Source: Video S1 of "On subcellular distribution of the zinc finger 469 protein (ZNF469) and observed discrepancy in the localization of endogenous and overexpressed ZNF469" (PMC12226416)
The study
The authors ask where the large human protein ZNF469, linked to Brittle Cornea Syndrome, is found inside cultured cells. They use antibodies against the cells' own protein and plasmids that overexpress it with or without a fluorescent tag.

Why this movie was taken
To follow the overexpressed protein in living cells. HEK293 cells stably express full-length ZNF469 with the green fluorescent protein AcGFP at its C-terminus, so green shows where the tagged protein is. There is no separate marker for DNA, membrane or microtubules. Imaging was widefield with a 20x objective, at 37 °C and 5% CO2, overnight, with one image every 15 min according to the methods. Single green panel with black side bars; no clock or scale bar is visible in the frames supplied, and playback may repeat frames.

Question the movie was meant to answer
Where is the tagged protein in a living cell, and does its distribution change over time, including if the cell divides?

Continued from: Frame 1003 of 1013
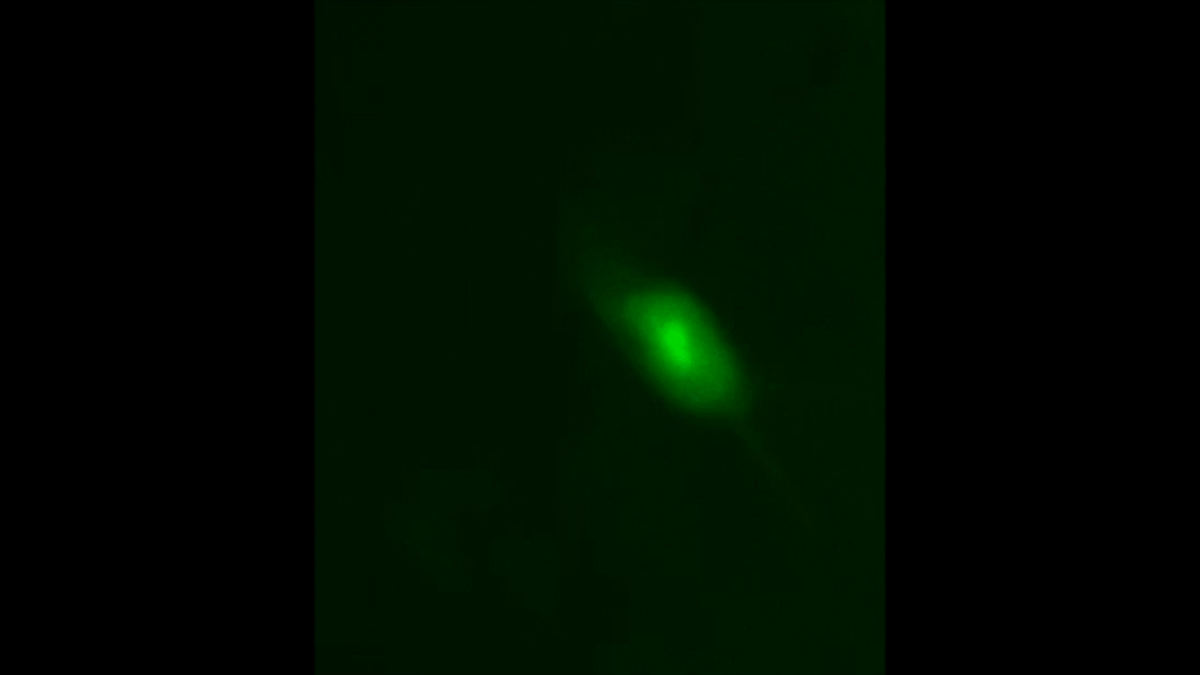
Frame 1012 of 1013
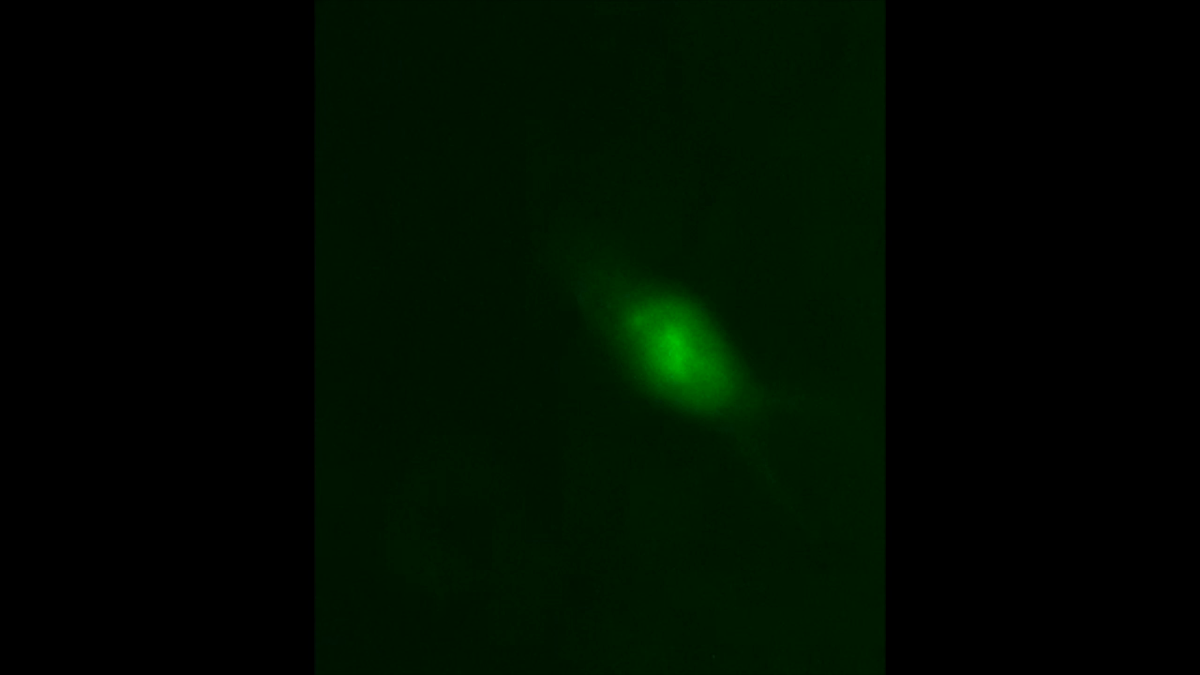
The daughter ends the movie anchored between its veil and its tail, changing only modestly in what looks like a single step between recorded images. The body stays in place, while the tail's base broadens and its visible strand becomes fainter and slightly more upright. A very faint process appears beside it, perhaps a new protrusion testing the dish as the rear attachment shifts.

Tagged ZNF469 still forms a central bar, now broader and weaker, and a small second spot appears at the oval's margin on the veil side. The cell is dimmer and softer-edged overall, so focus could explain the fading bar, though less easily the new spot. The oval's border now grades more into the cytoplasm, leaving nuclear refilling unproven.

Overall, the movie supports a probably nuclear-rich pool that disperses at mitosis, followed by strong enrichment on the intercellular bridge, probably on its microtubules. It does not establish whether the original interphase pattern returns.

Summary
A HEK293 cell carries tagged ZNF469 through one division, and the protein's distribution changes with the cell cycle. The movie holds 78 distinct images, about 19 h if one was taken every 15 min; each lasts 6 frames near the start and end and 20 frames through most of the middle, so frame number is not proportional to time.

From frames 7 to about 447, a motile cell keeps most of the protein in a bright, rounded body, with weak signal in its processes. By frames 190–229 this body is a smooth oval within much dimmer cytoplasm, probably the nucleus. Its brighter patch travels steadily round it, through more than one full turn in about 3.5 h (from about 169 to 447). From frame 449, about 9 h in, the sharp boundary is gone and signal fills a lens-shaped cell, consistent with nuclear envelope breakdown. The cell rounds and divides within about 30 min, and by 489 the protein is concentrated in two wedges, then bars, flanking a dark gap in the bridge. A faint stub is left at 589, about 75 min later, and the sisters look separate by about 667, some two hours after the bridge appeared. The daughter remaining in view stretches, with protein throughout its cytoplasm and in lengthwise streaks (754), then contracts into an oval with a central bar (1003–1012).

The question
The movie answers this partly. It clearly shows that the distribution changes and that division brings strong local enrichment on the intercellular bridge (489–570). Before division the protein is probably mainly nuclear, with some in the cytoplasm (clearest around 190–447). Loss of the sharp oval within one recorded step, with little change in total signal once brightness is allowed for, supports release at mitosis. The paper's companion movie of the same line is described as showing nuclear foci in interphase, which supports nuclear residence; this cell instead shows a smooth oval with one patch and no such array of foci. After division the protein occupies the cytoplasm and streaks that may be microtubule bundles (754). Whether it returns to the nucleus is unresolved: the final oval (1003–1012) could be a nucleus or thick perinuclear cytoplasm. Without DNA, membrane or microtubule markers, these compartments remain inferred. One overexpressing cell cannot show what the native protein does.

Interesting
1. The bridge bars flank a dark gap, narrow and then fade over about 75 min (489–589), with the membranes apparently parting later. In HeLa cells, too, bridge microtubules are cut well before the membrane (70 and 170 min after furrowing in one example; PMC10908825). ZNF469 may bind midbody-arm microtubules or a partner there, and be lost as they are cut. I am confident of the enrichment, moderately of microtubule binding. Test: tubulin and PRC1 co-imaging, brief nocodazole, an AcGFP-only control, and knockdown with timed abscission.

2. The daughter looks less nuclear than its mother for hours after division (691–979), despite a possible late return about 9 h after the bridge appeared. Import of so large a protein may be slow, or the retained pool may be held on microtubules. Confidence is low, because cell shape and focus also change. Test: confocal imaging with a DNA dye and nuclear envelope marker, photobleaching of the nucleus, and import-signal mutants.

3. The ZNF469-rich patch travels one way round the oval until envelope breakdown (about 169–447), averaging roughly 35° per 15 min and slowing toward the end, while the cell's processes do not turn with it. The nucleus may be rotating, carrying a stable ZNF469 domain. Confidence is fairly high for rotation of the oval's contents and low for a true domain. Test: track DNA and nucleoli in three dimensions, with dynein or actomyosin inhibition.

